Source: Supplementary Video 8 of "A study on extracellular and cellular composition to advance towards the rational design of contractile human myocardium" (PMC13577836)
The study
The authors build human engineered cardiac tissues by casting cardiomyocytes and cardiac fibroblasts, both derived from human induced pluripotent stem cells (line ESi007-A), in a hydrogel within a printed polycaprolactone fibre scaffold with hexagonal pores. They vary the hydrogel (fibrin or GelMA) and the proportion of fibroblasts.

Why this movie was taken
It belongs to a set of four comparing fibrin tissues seeded with 0, 5, 10 or 20% fibroblasts, filmed 2 weeks after casting. This one is most likely the 20% tissue (80:20 cardiomyocytes to fibroblasts). In this set the scaffolds have 20 fibre layers (about 200 µm thick) and were punched as 8 mm discs before seeding. Single panel, transmitted light at low magnification, with no fluorescent marker; the thin lines forming hexagons are the scaffold fibres. No clock or scale bar is printed, and frame interval is not stated.

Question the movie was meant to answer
What does the whole construct do in culture with this cell composition, and is its behaviour the same across the scaffold?

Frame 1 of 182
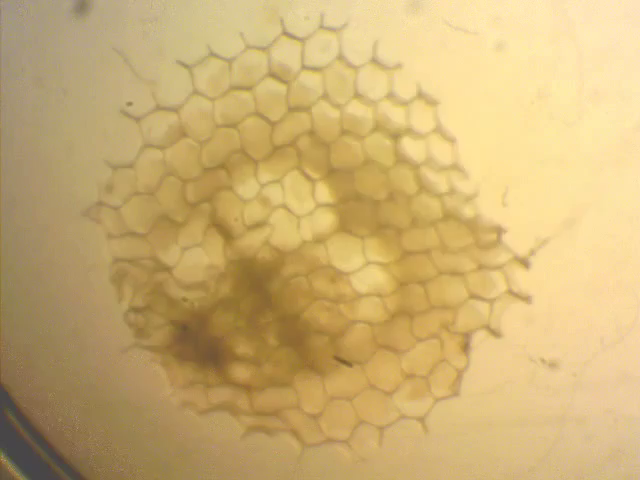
This is a living sheet of human heart muscle two weeks after casting: iPSC-derived cardiomyocytes, probably with about 20% cardiac fibroblasts, in fibrin held by hexagonal polycaprolactone fibres. In such tissues, cardiomyocytes depolarise, admit calcium and shorten their sarcomeres, and gap junctions pass excitation from cell to cell so that the sheet can beat as one. Fibroblasts pull on fibrin, remodel it and lay down matrix, which helps cardiomyocytes connect and transmit force, though too much traction can crumple the construct. The flexible fibres should deform with each contraction and spring back, so they will report where force is generated and whether regions contract together.

The tissue has already reshaped its scaffold. Near one edge it has gathered into dense, light-absorbing masses where the hexagons are crushed and folded, probably through sustained fibroblast traction and fibrin compaction, although uneven seeding or handling could contribute. Elsewhere pores stay open and tissue spans many of them as a thinner film, while paler pores near the centre and rim hold little material or none. Some rim pores show curved tissue margins, as expected of a gel pulling away from its fibres. A single frame cannot show whether the tissue is beating, or how uniformly.

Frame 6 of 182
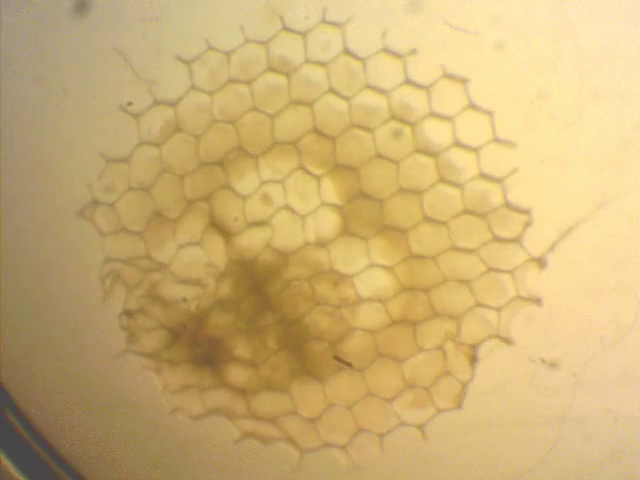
The tissue is relaxing after a contraction, so the first frame caught it shortened. The flank opposite the dense masses springs outward and its squeezed, slanted pores reopen into nearly regular hexagons, while marks on the dish stay put. Most of the recoil is over by frame 4, with little change afterwards. In relaxing cardiomyocytes, SERCA and the sodium-calcium exchanger clear cytosolic calcium and myosin lets go of actin; the stretched matrix and bent fibres then probably push the sheet back to its resting shape. That flank was also darker and partly blurred when shortened, so it probably buckled out of plane as well as shrinking.

Movement is uneven but not confined to the flank. The rim opposite it, including the folded margin beside the dense masses, also eases outward, by about a third as much, so tissue there had been drawn in by the same beat. The folds themselves persist, which supports lasting compaction on that side with a smaller beat superimposed. One relaxation cannot yet show the rhythm or how excitation spreads.

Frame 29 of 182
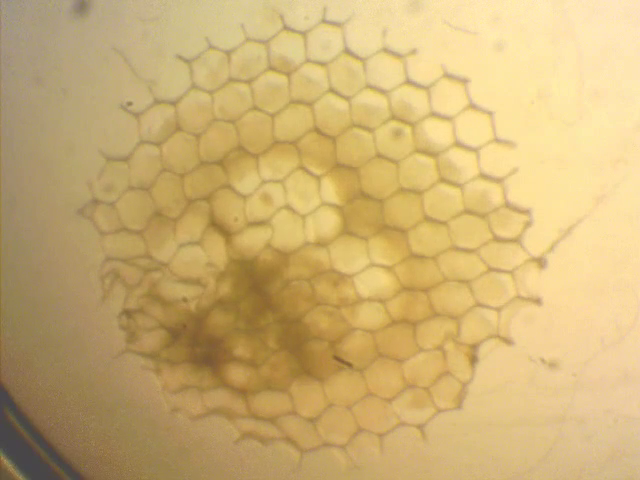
The tissue rests between beats: from frame 6 to frame 29 its pores hold their open shape, with no visible new contraction. Since most of the recoil was over by frame 4, this pause already far outlasts the relaxation, so the sheet beats intermittently, though the unstated frame interval prevents converting this to a rate. In iPSC-derived cardiomyocytes generally, weak inward-rectifier current and the activity of HCN channels and sodium-calcium exchange allow slow spontaneous depolarisation; some cells here are probably drifting toward threshold, which this movie cannot show.

No region visibly twitches on its own, including the dense masses. That fits a coupled sheet awaiting a common trigger, but small or weakly loaded contractions could go unseen at this magnification. The crushed hexagons stay folded throughout the rest, strengthening the case that their deformation is lasting compaction rather than part of the beat.

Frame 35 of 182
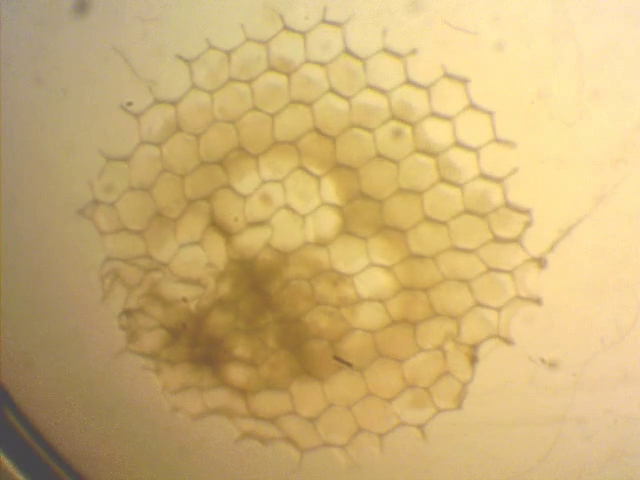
The tissue is still in diastole: from frame 29 to frame 35 the pores on the mobile flank stay open and regular, the opposite rim holds its place, and neither the folded margin nor the dense masses show a shift that stands out from frame-to-frame flicker. The pause now spans about 30 frames, against the few needed for most of the recoil, so the cardiomyocytes spend far longer relaxed than lengthening after that beat.

The steady outline suggests that the passive balance between bent fibres, matrix and any resting fibroblast tension is stable on this timescale. It does not show that the cells are electrically silent, because subthreshold depolarisation or calcium release too weak to move the scaffold would be invisible here. Whether the next beat comes at a regular interval, and whether the crumpled region joins it, remains open.

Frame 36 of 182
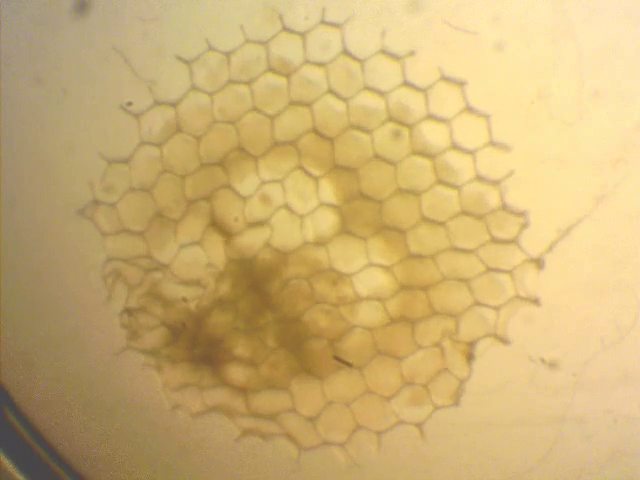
The resting sheet has begun a new contraction: cardiomyocytes are shortening and drawing the rim inward almost all the way round. Between frames 35 and 36 the mobile flank moves by about a tenth of a pore width. The arc across from it beyond the strand-bearing knob moves as much, and the rim opposite, including the folded margin, moves inward by roughly half that, while marks on the dish stay still. Calcium entry and release are presumably activating actin-myosin cycling; the shift is still small, so force is probably just starting to overcome the fibres' stiffness.

Facing parts of the rim move toward the interior together, so this is shortening and not a slide of the whole sheet. Even the folded region closes up by a few per cent, suggesting that muscle among its crumpled fibres is being recruited too. The rim knob joined to a trailing strand moves less than its neighbours on both sides, perhaps because it is tethered or stiffer.

Most regions have started by the same recorded picture, which fits rapid coupling through the sheet. It is too coarse in time to locate the trigger, and rim displacement sums shortening along the path, so it does not mark where force is strongest.

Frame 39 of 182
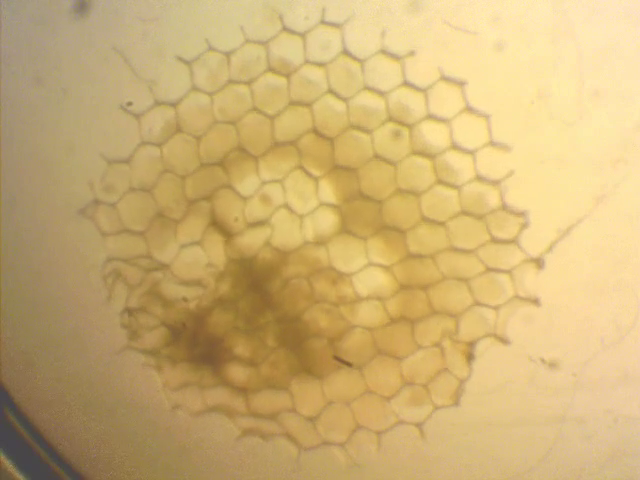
The sheet remains in the first, shallow stage of the contraction that began at frame 36. At frame 39 the flank is drawn in by about a tenth of a pore and the opposite and folded margins are still displaced inward with it, so the early shortening is shared across the construct and has not sprung back.

This stillness says little about the muscle. The movie renews its picture only every two to four frames, and frames 37 to 39 essentially repeat frame 36, so they cannot show whether force is rising, held or fading. What can be read is the starting geometry: all sides have moved toward the interior by a small amount, as expected when coupled cardiomyocytes begin to shorten together and the fibres have scarcely bent. A weak or partial beat would look the same at this point; the depth of shortening in the next renewed pictures must separate them.

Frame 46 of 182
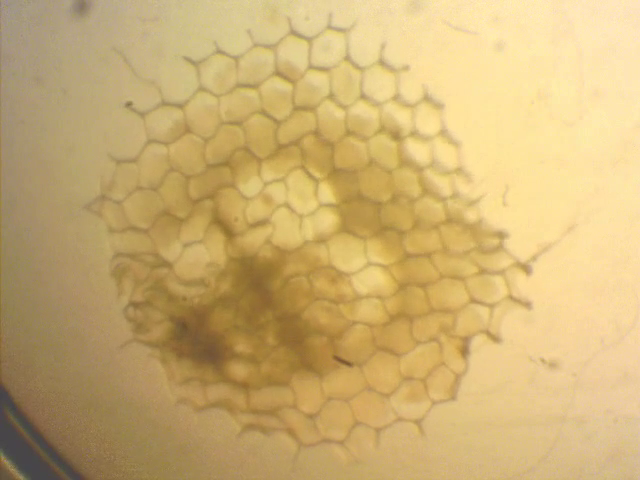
The sheet is now in a full contraction, which settles that it beats repeatedly. From frame 40 to 46 cardiomyocytes draw the mobile flank inward by about three quarters of a pore width, and its rim withdraws past a fixed mark on the dish. Pores there narrow strongly, so shortening or folding occurs locally. The outermost hexagons blur, suggesting that the thin flank tilts or buckles out of focus, which exaggerates its apparent shrinkage.

The rest of the rim moves inward too, mostly by an eighth to a quarter of a pore. The central pale pores lose about 7% of their area, so they are not mere empty gaps: muscle in or around them is working. The dense side also shortens: points across the folded margin come about a tenth closer and the darkest mass condenses, while its central part shrinks by only about 3%. Packed matrix probably limits shortening there, since small deformation does not prove weak force. The strand-bearing knob travels as far as the arc beyond it.

Shortening builds progressively over about ten frames from the onset at frame 36, with no sign that one side waits for another. Staggered recruitment or slow calcium release could set that pace.

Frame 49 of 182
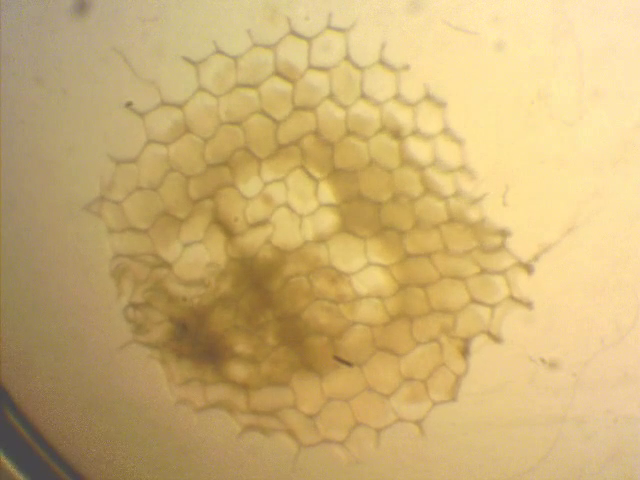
The contraction has passed its peak and the cardiomyocytes are starting to relax. Between frames 46 and 49 the mobile flank's rim creeps back outward, its knobs edging away from the dense masses while marks on the dish stay fixed. The flank's pores remain narrowed and its outermost hexagons blurred, so most of the shortening and tilt persists.

The reversal is shared: the opposite rim, the arc beyond the strand-bearing knob and the folded margin also ease outward slightly in the same renewed picture. Muscle across the sheet therefore turns from shortening to lengthening at about the same time, as expected of a coupled tissue. Calcium is probably falling as SERCA and sodium-calcium exchange remove it, letting crossbridges detach faster than they form, so the bent fibres and compressed matrix can begin to push the pores open.

This return is gentler than the first recoil, perhaps because that recording caught the fast middle of relaxation and this is its slow beginning. Only one new picture falls in the interval, so small differences in timing between regions would be missed.

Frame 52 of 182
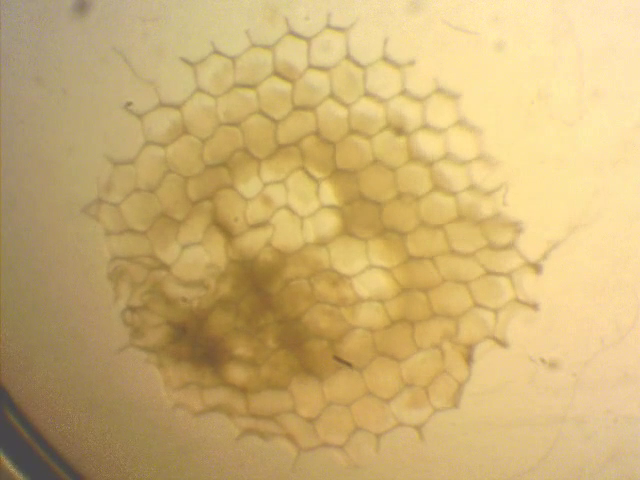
The sheet has entered the faster part of relaxation: cardiomyocytes are letting go and the flank is springing outward, its rim returning to the fixed dish mark it had withdrawn past. By frame 52 roughly half of the flank's inward displacement has been recovered. This fits my guess that frame 49 caught the slow beginning of relaxation. As cytosolic calcium probably falls, fewer crossbridges oppose the recoil of bent fibres and compressed matrix.

Recoil runs around the whole rim. The opposite and folded margins have eased outward by roughly a third to a half of their smaller excursions, and the arc beyond the strand-bearing knob by more. The knob travels less in absolute terms than the flank because it was drawn in less, but it has already recovered about two thirds of its displacement, so it does not relax late. Pores in the flank widen toward regular hexagons, but those beside the knob stay flattened and the outermost remain blurred, so relaxation and flattening of the sheet look incomplete. The dense masses keep their crumpled form while loosening slightly.

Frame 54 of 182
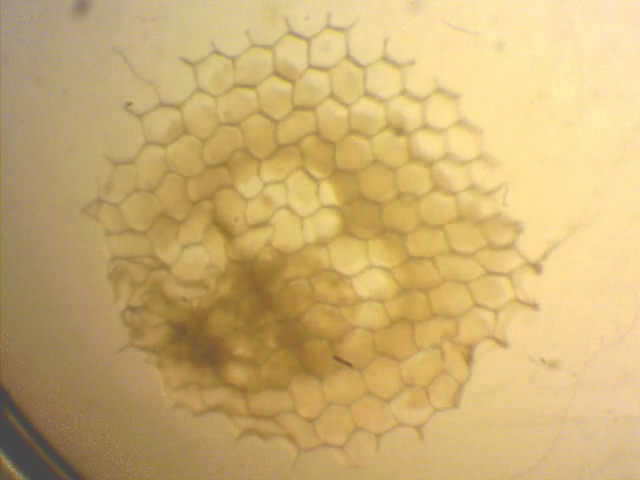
The sheet is still only part-way through relaxation at frame 54. The flank lies about half-way back toward its resting place, the pores beside the strand-bearing knob are flattened and the outermost hexagons there are blurred, so some cardiomyocytes probably still hold enough attached crossbridges to keep the bent fibres and compressed matrix loaded.

Nothing moves between frames 52 and 54, on the flank, the opposite rim or the dense side, but this is not evidence of a pause in relaxation. Frames 53 and 54 repeat the picture of frame 52, including its background, so the tissue may have gone on lengthening unseen. The partial opening itself is real, and it shows that active shortening ends gradually over several frames and not in one release. Whether the rest of the recoil is set by slow calcium clearance, by matrix stretching back or by the flank unfolding cannot be read from a repeated picture.

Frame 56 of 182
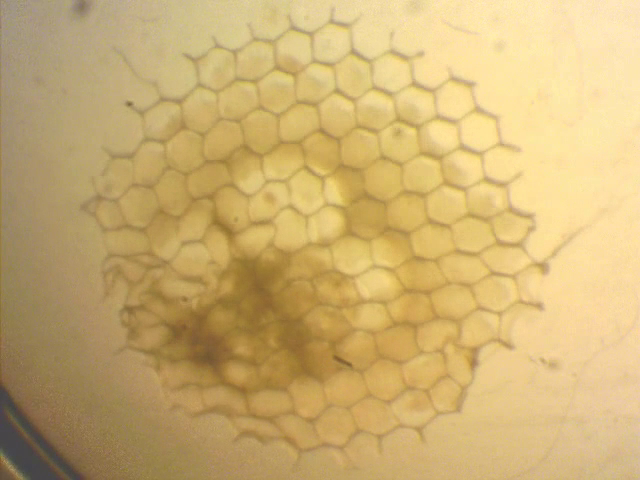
The sheet completes its relaxation by frame 56: the flank springs outward and its flattened pores reopen into nearly regular hexagons. The outermost hexagons also come back into focus, so the tissue has probably flattened as it lengthened, with bent fibres and matrix returning stored elastic energy once too few crossbridges remained to oppose them. The change looks abrupt only because frames 53 to 55 repeat the earlier picture; four frames of recoil are shown at once. From onset at frame 36 the beat lasted about 20 frames.

The sheet regains its size but not its old position. It now rests turned clockwise by about 1°, and the flank's rim lies slightly beyond its place before the beat, while dish marks have not moved. The turn pivots near the dense masses, so that side may grip the dish best while the freer flank slides. Pores beside the strand-bearing knob remain somewhat elongated. The dense masses stay compacted, although the folded margin has widened again after shortening with the beat.

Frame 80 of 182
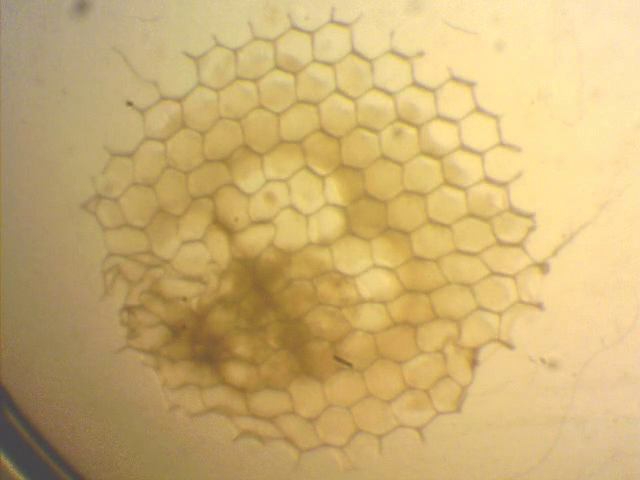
The tissue is back in diastole: after a last slight settling by about frame 58, the flank's rim and pores hold their open shape to frame 80, and the opposite rim, central pale pores and dense masses show no movement beyond flicker. Relaxation was therefore essentially complete by frame 56, and bent fibres, matrix and any steady fibroblast pull are again in balance. The small clockwise turn left by the last beat neither reverses nor grows during this rest, so contraction, not drifting medium, probably produced it. The sheet returned to this same kind of long rest after both beats, which fits slow, intermittent pacemaking.

The pores beside the strand-bearing knob stay slightly elongated throughout, so this is probably their resting shape, set by local tethering or remodelling. Lingering contraction should have faded over this time.

About 32 frames separated the end of the first recoil from the onset at frame 36. This rest has lasted 24, so the silence does not yet suggest a missed beat. If pacing is regular, the next should begin near frame 88.

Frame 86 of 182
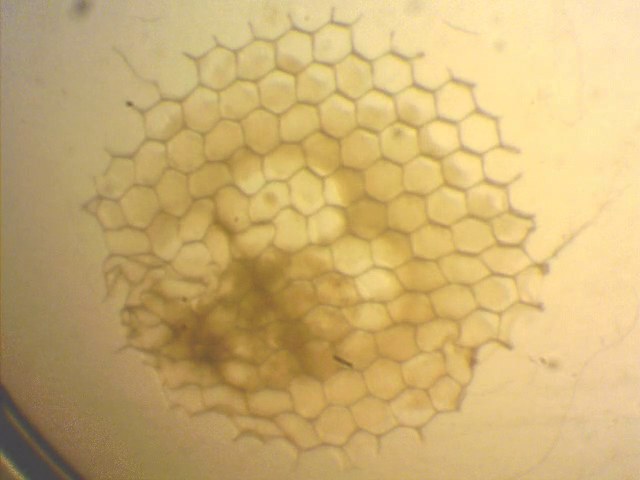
A new contraction has begun. The sheet rests through frame 83; at frame 84 the flank, the opposite rim, the folded margin and the arc beyond the strand-bearing knob all shift slightly toward the interior, and they are still drawn in at frame 86. The movement is only a few hundredths of a pore width, but facing sides move toward each other while dish marks stay put, so cardiomyocytes are shortening across the sheet. The folded margin closes up by about 2%, so it is recruited by the same picture as the open tissue.

Force has probably only just begun to load the fibres, as calcium rises and the first crossbridges attach. Frames 85 and 86 repeat frame 84, so the small shift is not a sign that the contraction has stalled.

The onset follows the previous one, at frame 36, by 48 frames, and comes about 28 frames after the last recoil ended. That is close to the earlier pause and slightly before my estimate of frame 88, which fits a fairly steady pacemaker. Its site cannot be told, because all sides are already moving in the first picture that shows the beat.

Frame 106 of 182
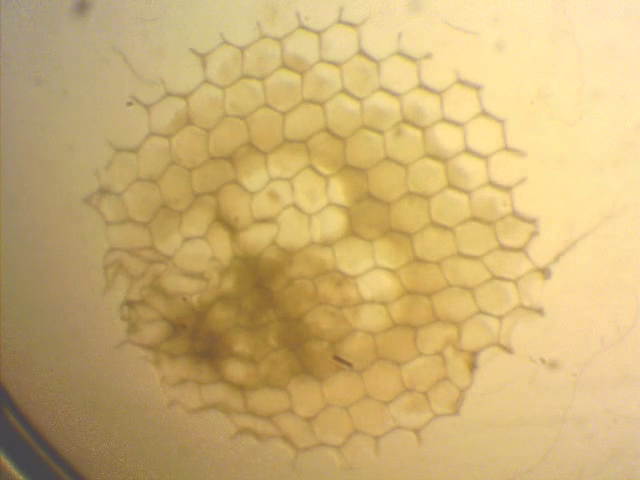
The tissue has completed a third full beat. The contraction that began at frame 84 deepens from frame 88, is deepest around frames 92 and 93, has partly released by frame 96, and the sheet is open again by frame 106. The beat lasts about 22 frames, close to the second beat's 20, and its onset came 48 frames after the one before, so pacing and the contraction cycle look steady, though the pacemaker's site remains unknown.

Cardiomyocytes narrow the same flank pores and blur its outermost hexagons again. The rest of the rim moves inward by about a third as much, the pale pores shrink by about 9%, and points across the folded margin come more than a tenth closer before separating again. The unevenness is thus a repeatable property of the construct, probably reflecting local compliance and muscle distribution, and the dense side takes part in each beat. The half-open form at frames 96 to 99 is one picture repeated, so it does not show a step in relaxation.

The sheet again comes to rest turned further clockwise, by about 1.4°, which carries the flank's rim slightly beyond its frame 86 position without changing its size.

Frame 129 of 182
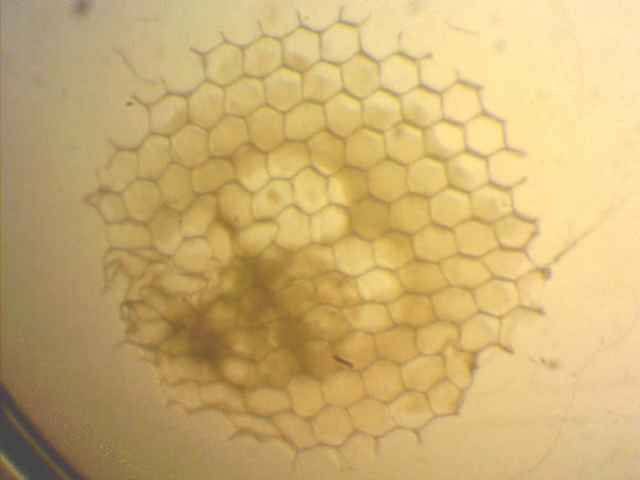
The tissue is in its third long diastole. The sheet settles slightly until about frame 110, and then the flank's rim and pores, the opposite rim, the central pale pores and the compacted masses all hold their positions to frame 129. No part of the sheet twitches alone, so any spontaneous activity between beats is too weak or too local to bend the fibres.

The steadiness also bears on the flank's place at frame 106. An elastic overshoot should have sprung back by now; instead the whole sheet keeps its size and stays turned clockwise, by nearly 3° in all since the first rest. The tissue has therefore slid round on the dish as a body, and the flank has not stretched. Because nothing turns during the rest, the slide belongs to the beats, probably as uneven shortening and recoil meet friction with the dish.

This pause has lasted at least 23 frames, still short of the 28 that preceded the last onset. If the pacemaker keeps its 48-frame rhythm, contraction should begin around frame 132.

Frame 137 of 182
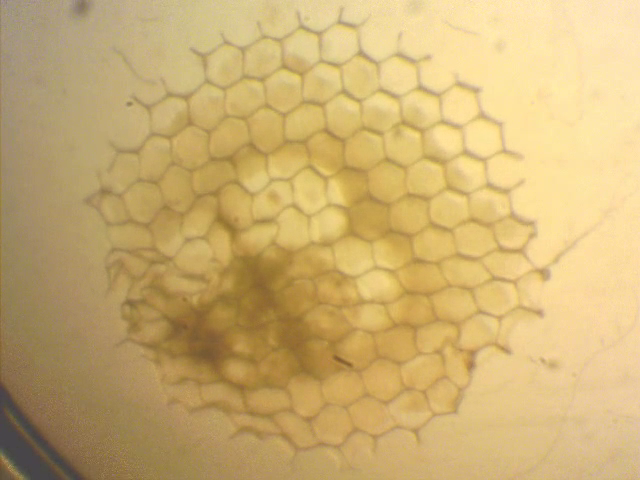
The tissue has begun its fourth contraction: the sheet still rests through frame 133, then by frame 134 its rim edges inward all round and stays drawn in to frame 137. The flank moves most, but the opposite rim and the folded margin move in by a comparable amount while marks on the dish stay put, so cardiomyocytes are shortening rather than the sheet sliding. The folded region closes up by about 2%, as the flank pores do, which again argues that muscle on the dense side is activated with the rest. Too little force has built to bend the fibres far, probably because calcium and crossbridge attachment are just rising. The apparent hold is a repeated picture, as it was at the two earlier onsets.

The onset comes 50 frames after the one at frame 84, against 48 before, and about 28 frames after the last recoil, as last time. With pictures renewed only every two to four frames, these intervals are indistinguishable, so the spontaneous rhythm is steady over the three onsets seen.

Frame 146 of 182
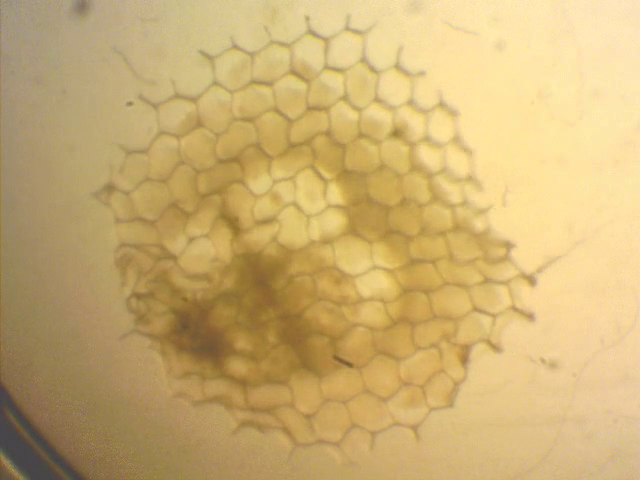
The fourth beat is now confirmed: the small shift at frame 134 was its onset, and cardiomyocytes are pulling the sheet into deep contraction. The flank is about half-way in by frame 138, three quarters by 142 and deepest at 146, so shortening builds steadily; the pictures renew only every four frames here, which makes it look stepped. This even build-up fits rising calcium and crossbridge force throughout the tissue, without needing a late wave of recruitment or a sudden fold.

The flank's pores narrow, its outermost hexagons blur, and one junction between pores darkens, probably as tissue bunches or tilts there. The strand-bearing knob travels far less than the flank beside it but about as far as the rim on its other side, so it may simply mark where the compliant sector ends. The opposite rim moves in by about a third as much as the flank. On the dense side, points across the folded margin again come about a tenth closer and the darkest mass condenses, while its central part changes by only about 3%. Activity is therefore widespread, while large visible deformation stays concentrated in the compliant flank.

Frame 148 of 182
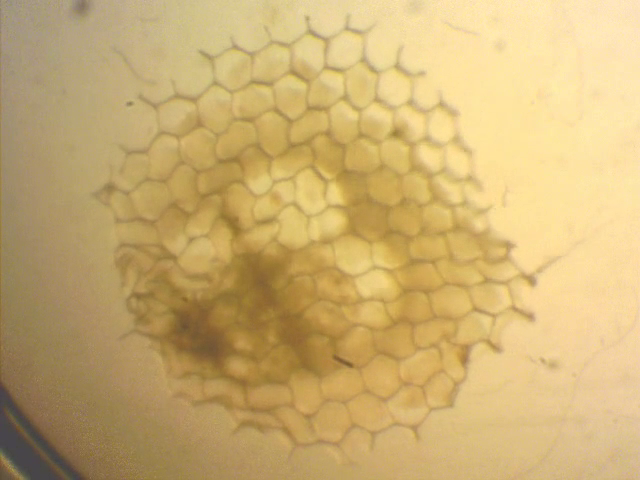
The sheet is shown at the depth of its fourth contraction: at frame 148 the flank's rim stays drawn in, its pores narrowed and its outermost hexagons blurred, and the opposite rim and folded margin remain displaced inward. In this state the cardiomyocytes' active force loads the bent fibres and compressed matrix, with cytosolic calcium presumably still high enough to keep many crossbridges attached.

Nothing moves between frames 146 and 148, but these frames repeat a single picture, so the stillness does not establish a mechanical plateau, and it cannot show whether one region starts to lengthen before another. It should not be read as the duration of calcium release or of crossbridge activity. What the picture does show is the spread of shortening at peak: the compliant flank is folded in far more than the rest, yet every major sector, including the dense side, is shorter or displaced toward the interior compared with the preceding rest.

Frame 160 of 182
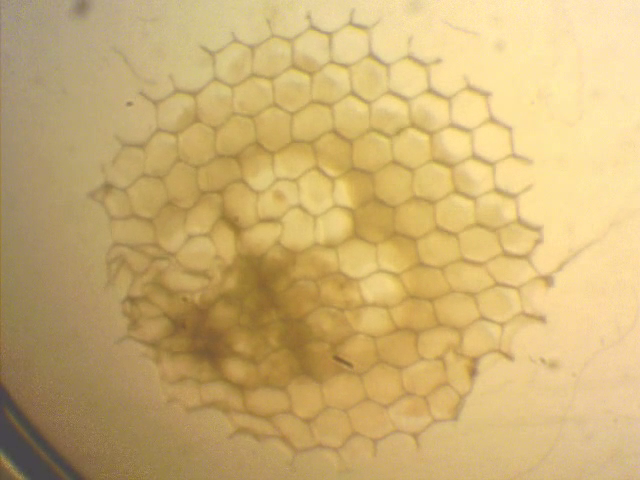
The cardiomyocytes have released the fourth contraction, returning the sheet to diastole. The flank is already edging outward by frame 150, keeps opening through 154 and is regular by 156, then settles only slightly to frame 160. As calcium is probably cleared and crossbridges detach, bent fibres and compressed matrix push the pores open. The outermost hexagons sharpen only after frame 154, so the tissue probably flattens late, once little active force remains. The junction that darkened at frame 146 clears too, fitting reversible bunching or tilting.

With pictures renewed every two frames, this recoil is seen to be gradual. The beat lasted about 22 frames from onset, like the 20 and 22 of the two before. The opposite rim and the folded margin ease outward together with the flank, and the folded margin widens again while staying crumpled, so the dense side relaxes as well as shortens.

The sheet comes to rest turned a further 1.6° clockwise, again about a point near the dense masses. If the next onset follows by about 49 frames, it would fall just after the movie ends.

